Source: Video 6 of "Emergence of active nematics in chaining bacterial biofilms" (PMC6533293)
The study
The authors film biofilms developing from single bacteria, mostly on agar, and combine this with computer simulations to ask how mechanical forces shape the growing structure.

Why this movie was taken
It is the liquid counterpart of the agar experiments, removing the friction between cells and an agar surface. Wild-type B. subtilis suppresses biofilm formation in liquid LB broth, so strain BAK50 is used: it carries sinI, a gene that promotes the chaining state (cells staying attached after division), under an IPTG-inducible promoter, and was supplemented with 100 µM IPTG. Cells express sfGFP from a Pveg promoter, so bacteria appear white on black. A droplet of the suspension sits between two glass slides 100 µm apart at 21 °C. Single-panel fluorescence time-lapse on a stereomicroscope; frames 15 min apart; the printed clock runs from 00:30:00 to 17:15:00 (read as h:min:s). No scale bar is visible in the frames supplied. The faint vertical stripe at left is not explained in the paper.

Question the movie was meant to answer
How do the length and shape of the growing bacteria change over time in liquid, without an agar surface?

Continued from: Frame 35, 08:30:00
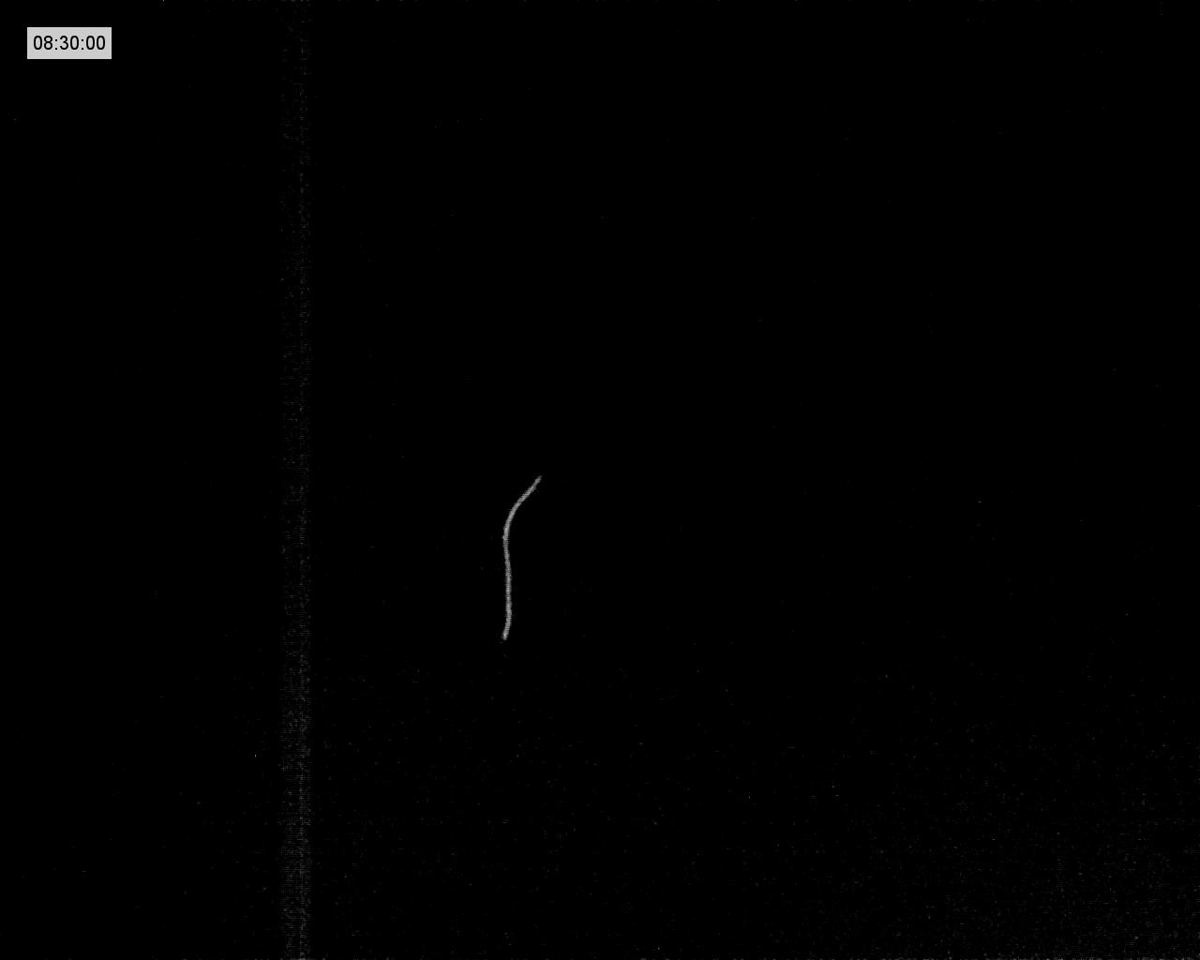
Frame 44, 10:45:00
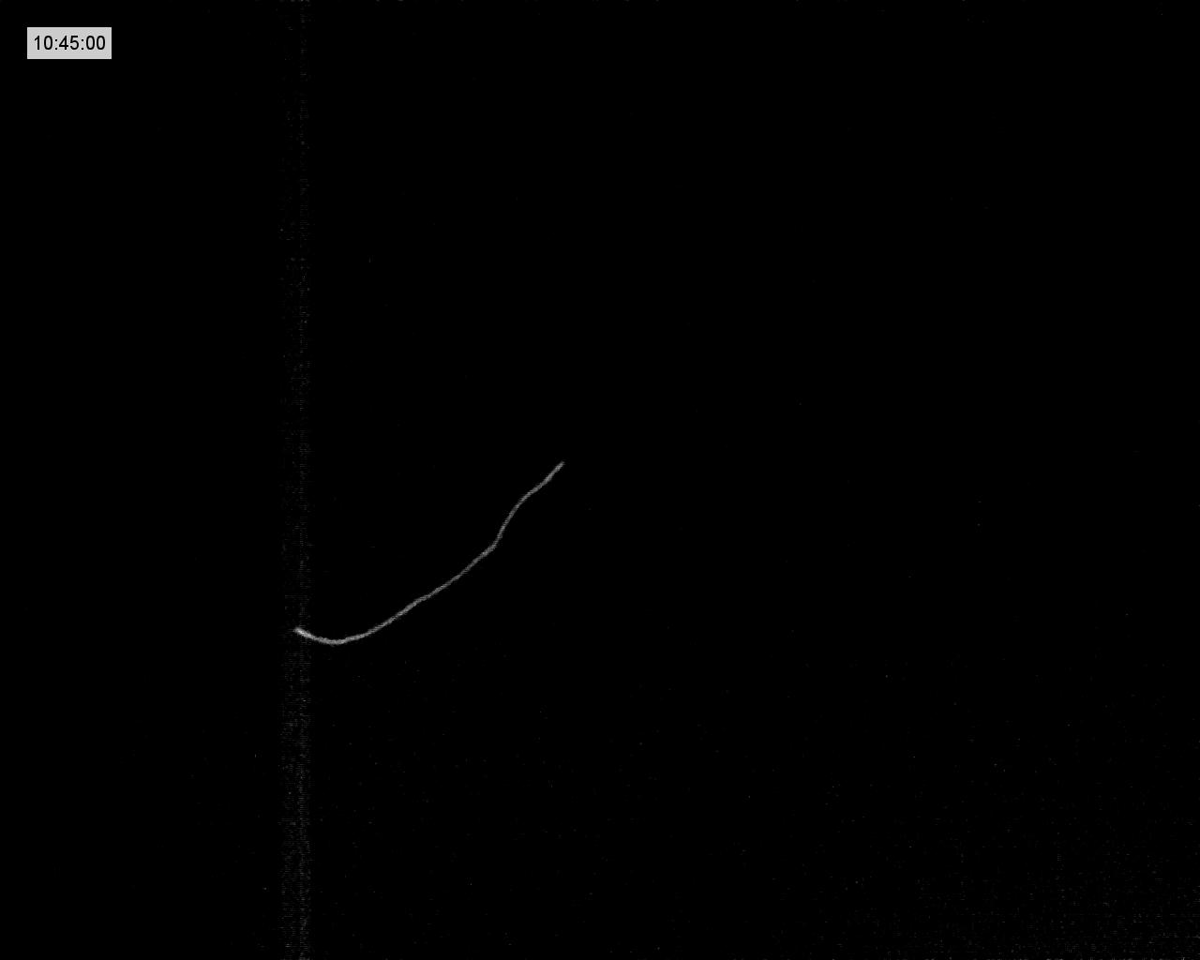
The chain nearly doubles again, growing about 1.9-fold, so cells still insert side wall with a doubling time near 2.3 to 2.5 hours and daughters remain joined.

The long arm does not turn steadily: it swings outward until 09:30, back by 10:00, then outward again. Its tip reverses curvature at about 08:40, 09:20, 10:00 and 10:20, ending in a hook of about 50°. These reversals come faster than the roughly hourly pace of the first ones. Growth-added twist predicts that speeding up, because a longer chain adds more twist per minute, although flow could also move the arm. At 10:30 the tip briefly looks much brighter, probably because it tilted in depth and was seen partly end-on. By 10:45 it dims and the chain seems to gain more length than usual, as if lying flatter.

The short end keeps its direction and creeps little, so a stretch near it may be held against glass while the long arm moves freely. The original bend has opened to roughly 15°, and an opposite kink lies beside it. It may have relaxed, or a bend still set in the wall may have rolled partly out of the image plane. Compressive buckling remains unproven.

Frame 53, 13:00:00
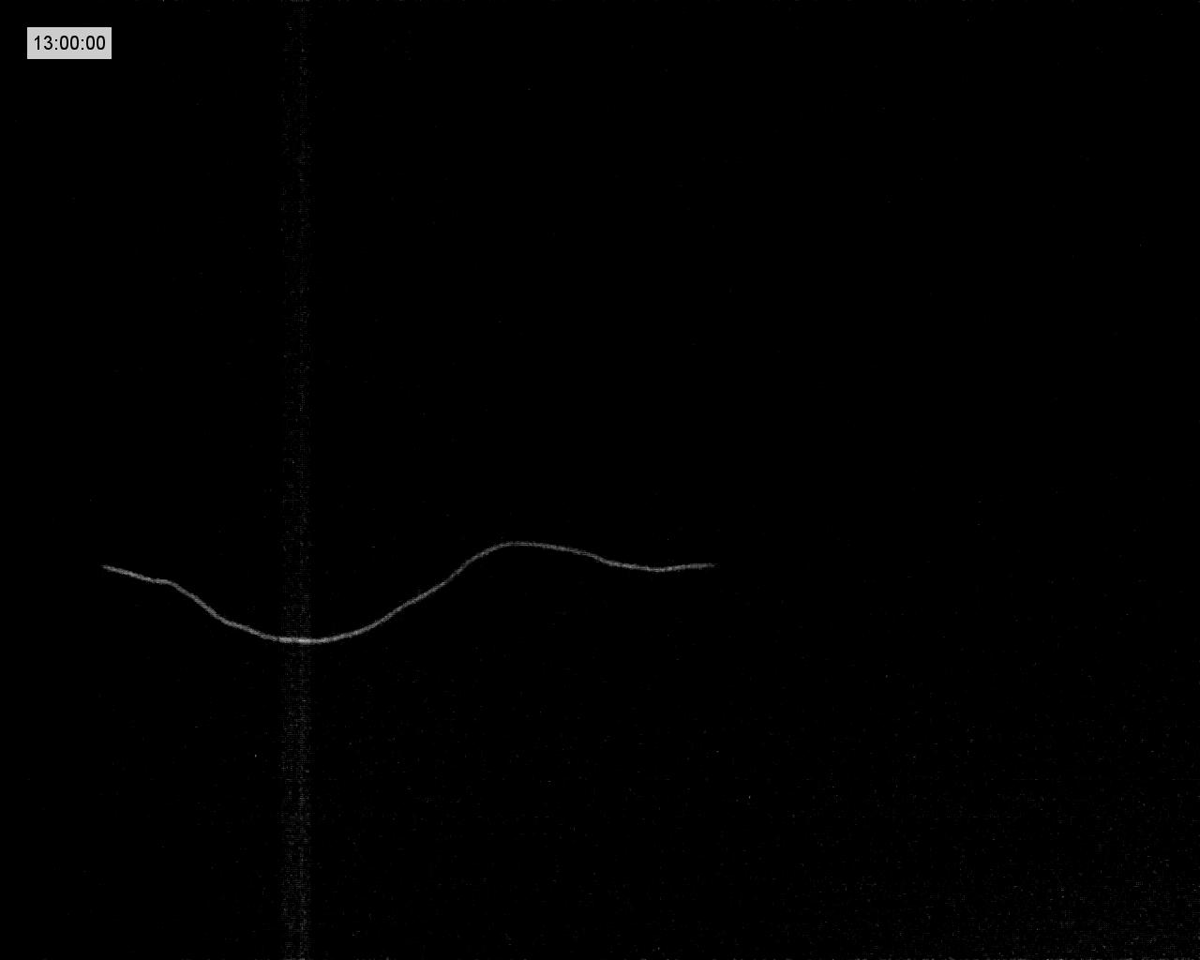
The chain nearly doubles again, growing about 1.9- to 2-fold with a doubling time near 2.3 to 2.4 hours, so exponential side-wall growth continues and nothing detaches. Both arms now bend freely. The hooked end of the long arm flips to the other side by 11:15, is back by 11:45 and has flipped again by 12:15. At 12:45 it fades out of focus, then returns sharp by 13:00, swung upward from its earlier side. Repeated reversals at 20 to 45 minute spacing with a passage through depth fit a curved chain rolling about its axis as growth adds twist, though flow remains possible.

The short tip starts to shift by 11:15, and its arm turns back and forth before swinging roughly 45 to 50° between 12:15 and 12:30. Any hold on the glass that I proposed earlier was therefore temporary, if it existed.

At 12:00 the chain is almost straight, but bends rolled edge-on would also look straight, so this does not show whether they are set in the wall. By 13:00 it forms a broad wave with alternating bends, including within its interior. Drag compression grows steeply with length, but by my rough estimate slow growth in a watery medium still loads so stiff a wall far below buckling; twist or flow is the likelier cause.

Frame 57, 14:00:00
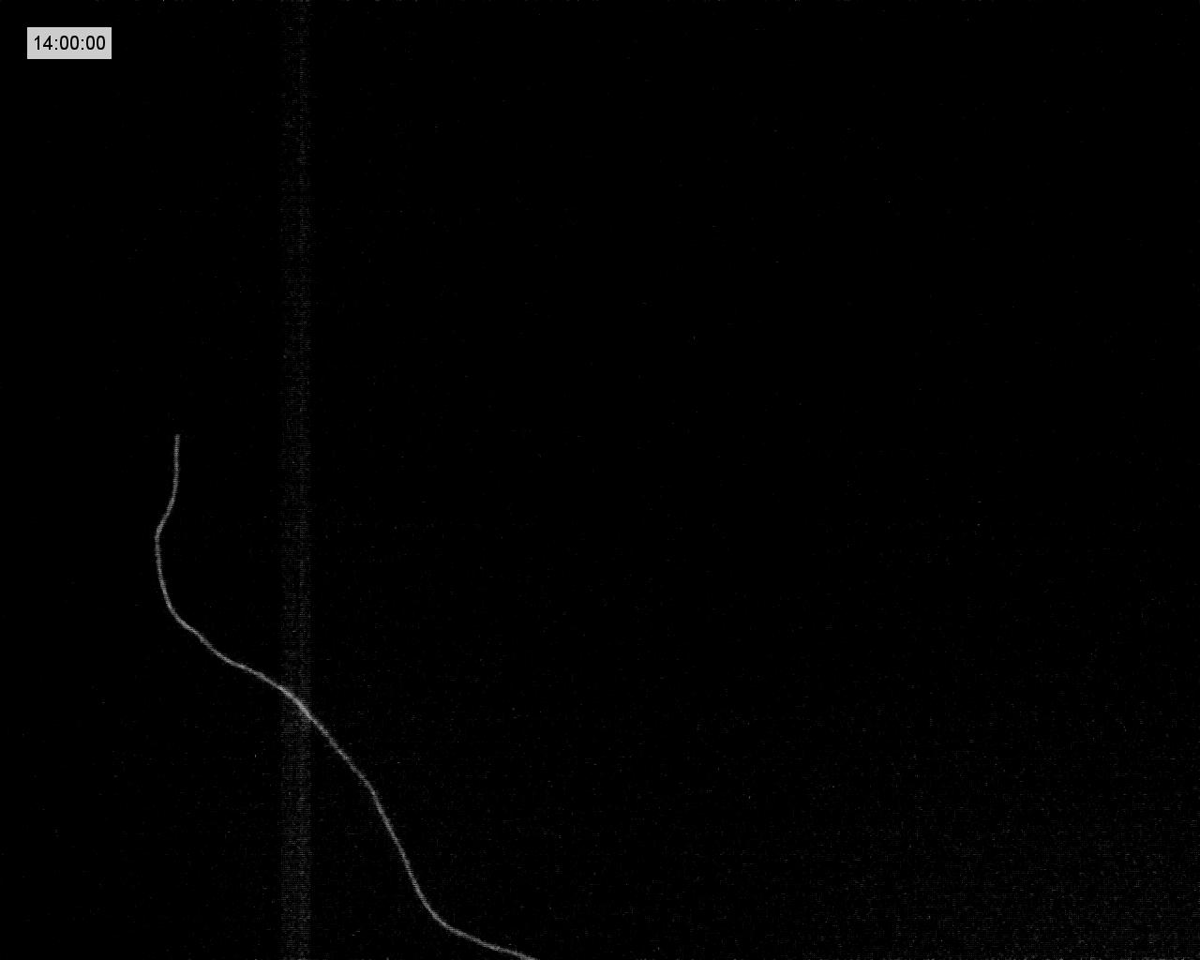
The chain now turns as well as lengthens, swinging both arms in the same rotational sense while an interior stretch stays nearly still until 13:45. The long arm's tip, the one that hooked and flipped until 13:00, turns by roughly 75 to 80° over the hour, ending almost perpendicular to its former direction.

The short-end arm moves through the depth of the liquid. It dims partway along at 13:15, and by 13:30 its end is blurred and the chain appears shorter. This is probably foreshortening rather than breakage, because a longer continuous chain is visible at 13:45. The short-end arm also curves to opposite sides at 13:15 and 13:30, so reversals are no longer confined to the long arm. The depth excursion strengthens the case for three-dimensional rotation, whether driven by growth-induced twist or by flow.

The short tip leaves the field by 13:45, so total length and doubling time can no longer be measured, and an unbroken end cannot be confirmed. The alternating bends show a long chain that something now bends easily, but such a large swing cannot be explained by axial growth alone. Twist combined with flow is likelier than compression.

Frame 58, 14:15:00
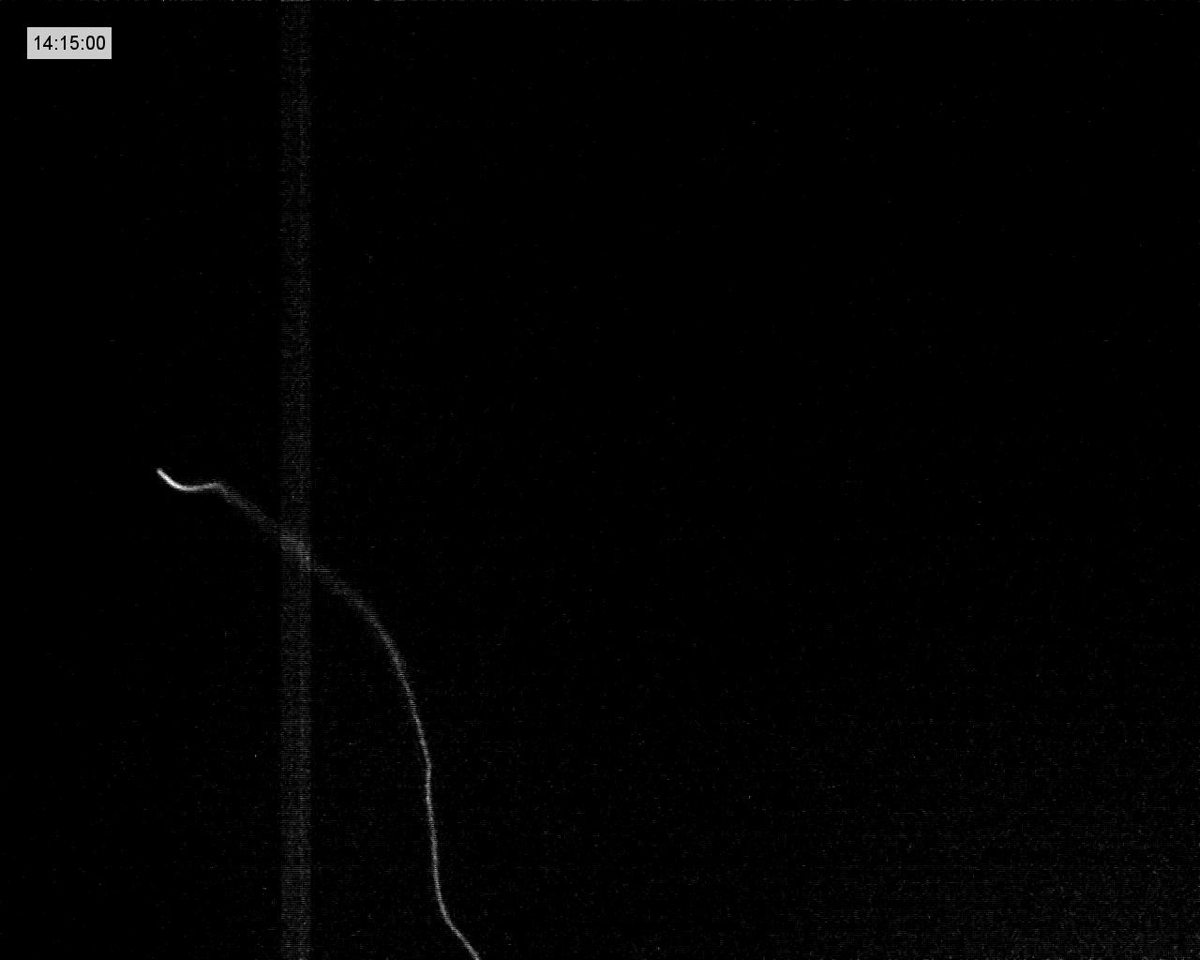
The chain is now bending strongly in three dimensions, with the part near the long arm's free tip lifting or sinking through the liquid. A long stretch behind this tip becomes faint and broad, as expected for cells leaving focus, while the tip comes out sharp and much brighter. The tip also looks shorter than before, so it is probably tilted steeply, stacking sfGFP along the line of sight. Pveg expression rising only there within 15 minutes is unlikely.

The deep bend next to this tip has nearly flattened, replaced by a broad arch curving the opposite way. With so much of this stretch out of focus, the bend may have relaxed elastically or simply rolled over; the image does not separate them. Growth at the earlier rate would add only about 7% in this time, too little by itself for such a sideways sweep. Sudden release of stored bending or twist is plausible, as is flow. The visible chain remains continuous, but its projected length cannot report growth.

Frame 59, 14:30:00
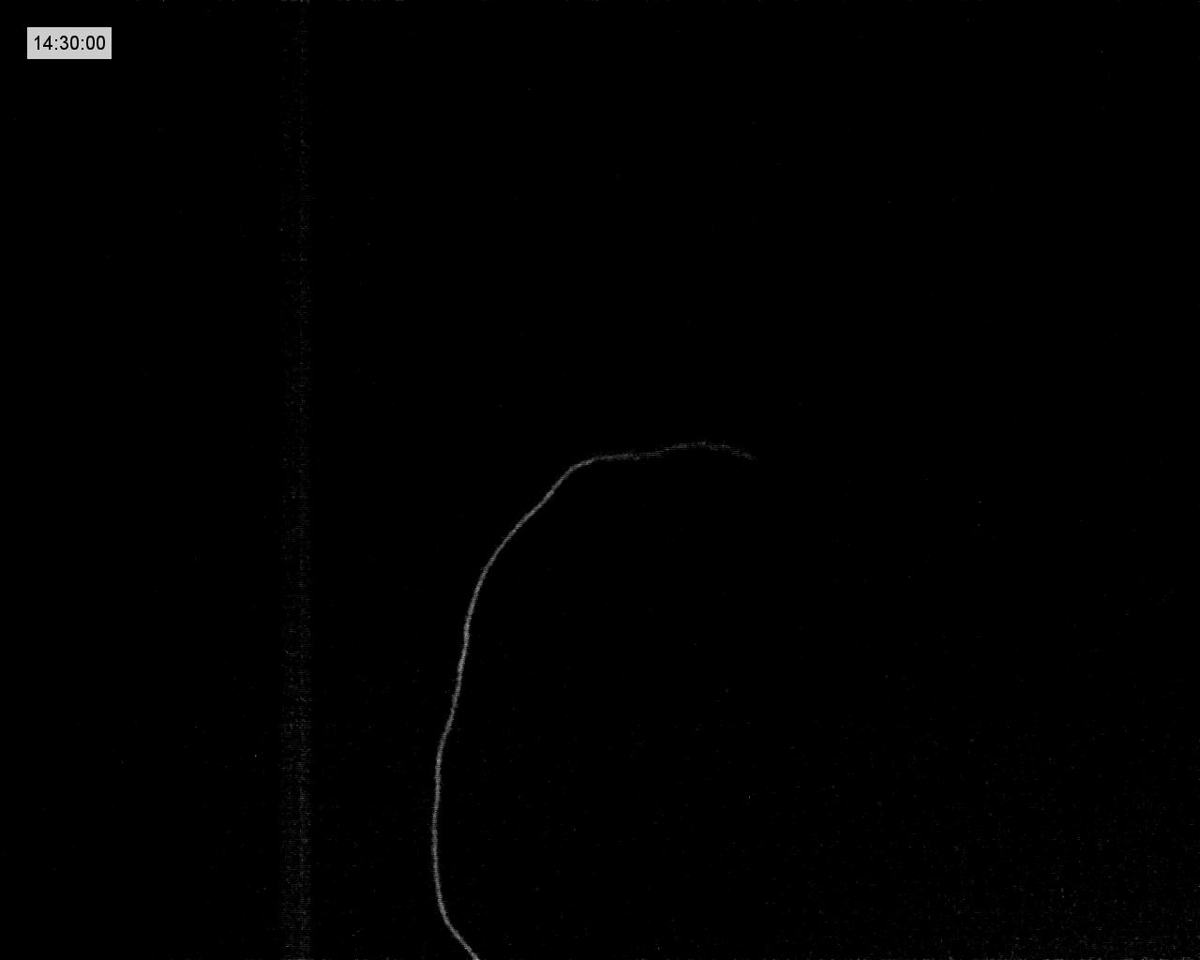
The long arm has swung across to the opposite side, by roughly 60 to 65° in 15 minutes, while the stretch where the chain leaves the field hardly moves. The arch has reversed sides and deepened, turning nearly twice as far as before. Simple release of stored bending, which I suggested at 14:15, would straighten the arm rather than recurve it this strongly. A curved arm rolling about half a turn around its axis would give this result, and its defocus at 14:15 could be the passage through depth. Growth-driven twist could power that roll; flow pushing a flexible arm remains possible.

The tip that shone brightly is now dim, supporting steep tilt rather than a local rise in Pveg expression. The visible part gains roughly 15% in length, more than expected from growth alone, so much of it is probably lost foreshortening. The visible chain remains continuous, with small undulations that could reflect a shallow helix, flexible junctions or compression.

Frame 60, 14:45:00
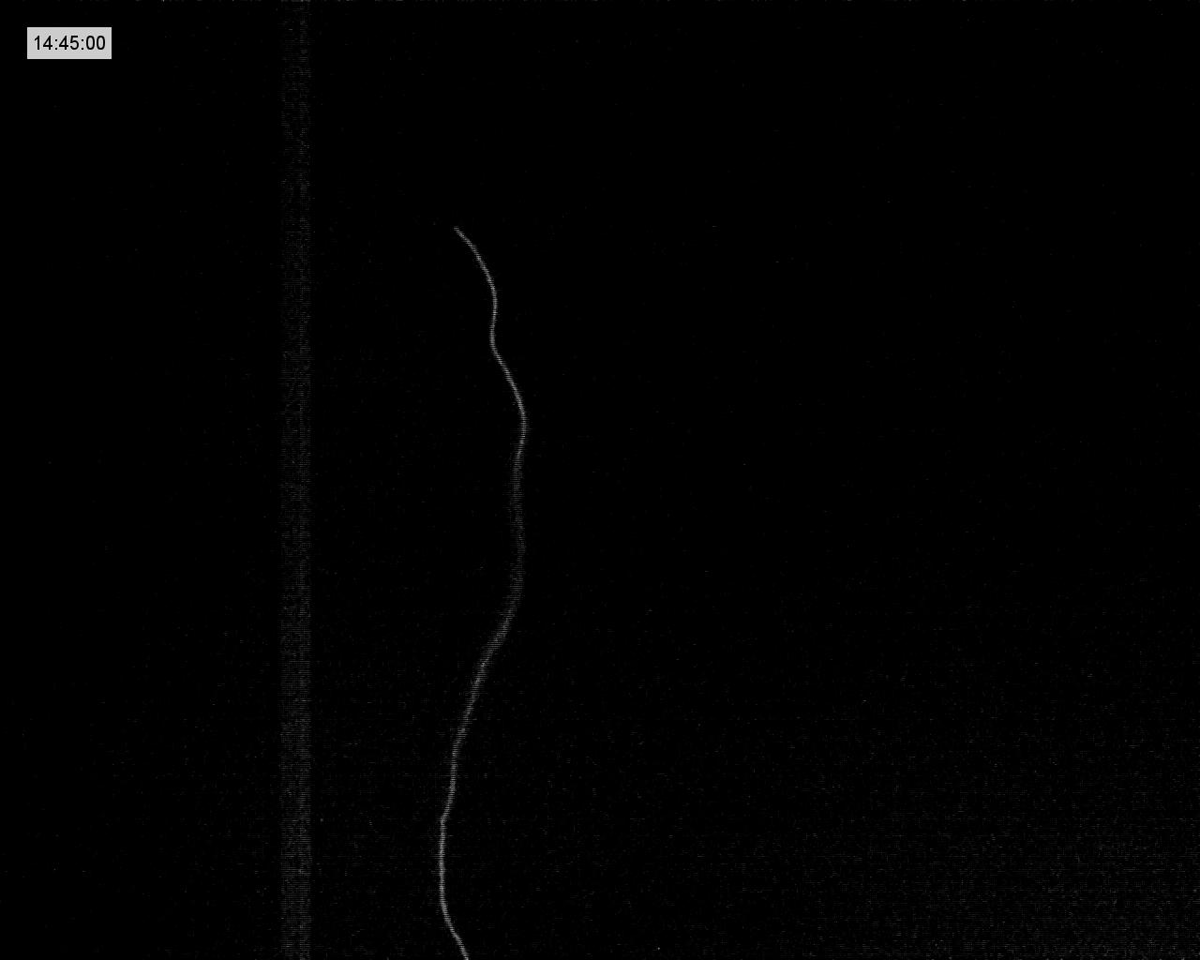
The long arm swings back from its sideways arch and becomes a serpentine wave. The line from the anchoring-like, nearly still stretch beside the field edge to the tip turns by about 30 to 35°, and the tip itself by about 130°, now pointing to the opposite side. The middle of the arm goes faint and broad while the previously dim tip sharpens, so the arm again moves through depth.

A roll of one fixed arc, which I favoured at 14:30, is too simple, because the arch opens while several alternating bends deepen. Different segments probably twist by different amounts, giving an irregular helix seen in projection; part of the arch may also have relaxed elastically. Compression vanishes at the free tip, where the tightest bends lie, so drag does not explain them; flow could also shape this end.

The visible contour gains roughly 5%, compatible with continued side-wall growth but unreliable with tilt and an off-field end. The visible chain stays continuous.

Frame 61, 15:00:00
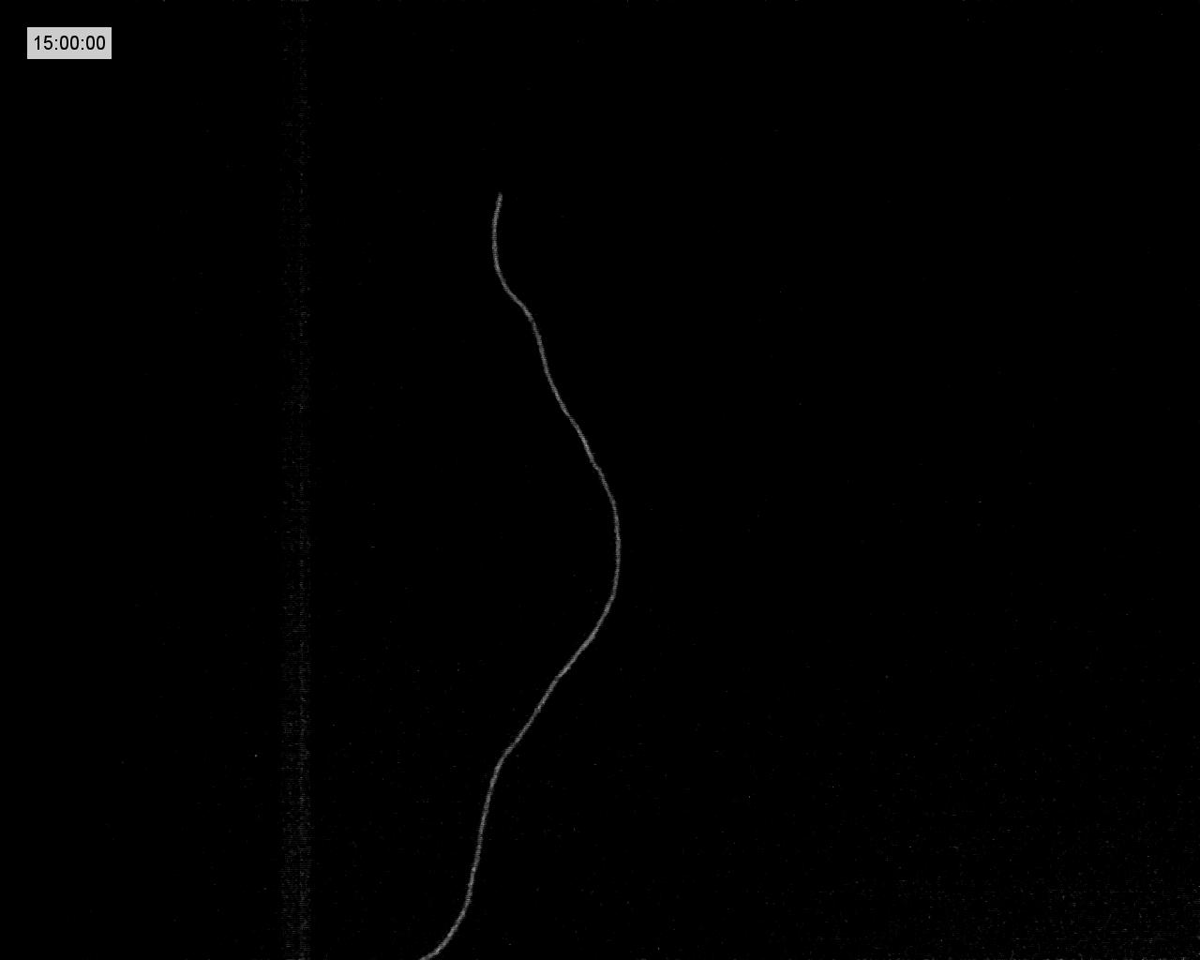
The chain's interior bows into a broad arch turning by about 60° over its central part. This arch lies roughly where the previous frame showed a faint, broad stretch, and that stretch is now sharp, so some of the curvature was probably hidden in depth and has rolled into view. The bend nearest the free tip of the long arm also reverses sides. Together these favour unequal rotation of segments around the chain axis, as expected if growth adds twist, though flow could do the same.

Drag-driven buckling would also put its largest arch in the interior, where compression can build up, so one frame cannot exclude it. The visible contour gains roughly 12%, more than the 7% or so expected from growth, so recovered foreshortening or sliding at the field edge probably contributes.

The stretch leaving the field now shifts sideways and turns by about 75°, so the anchoring-like point I noted at 14:45 is not a lasting hold. The visible chain remains continuous, consistent with daughters staying joined.

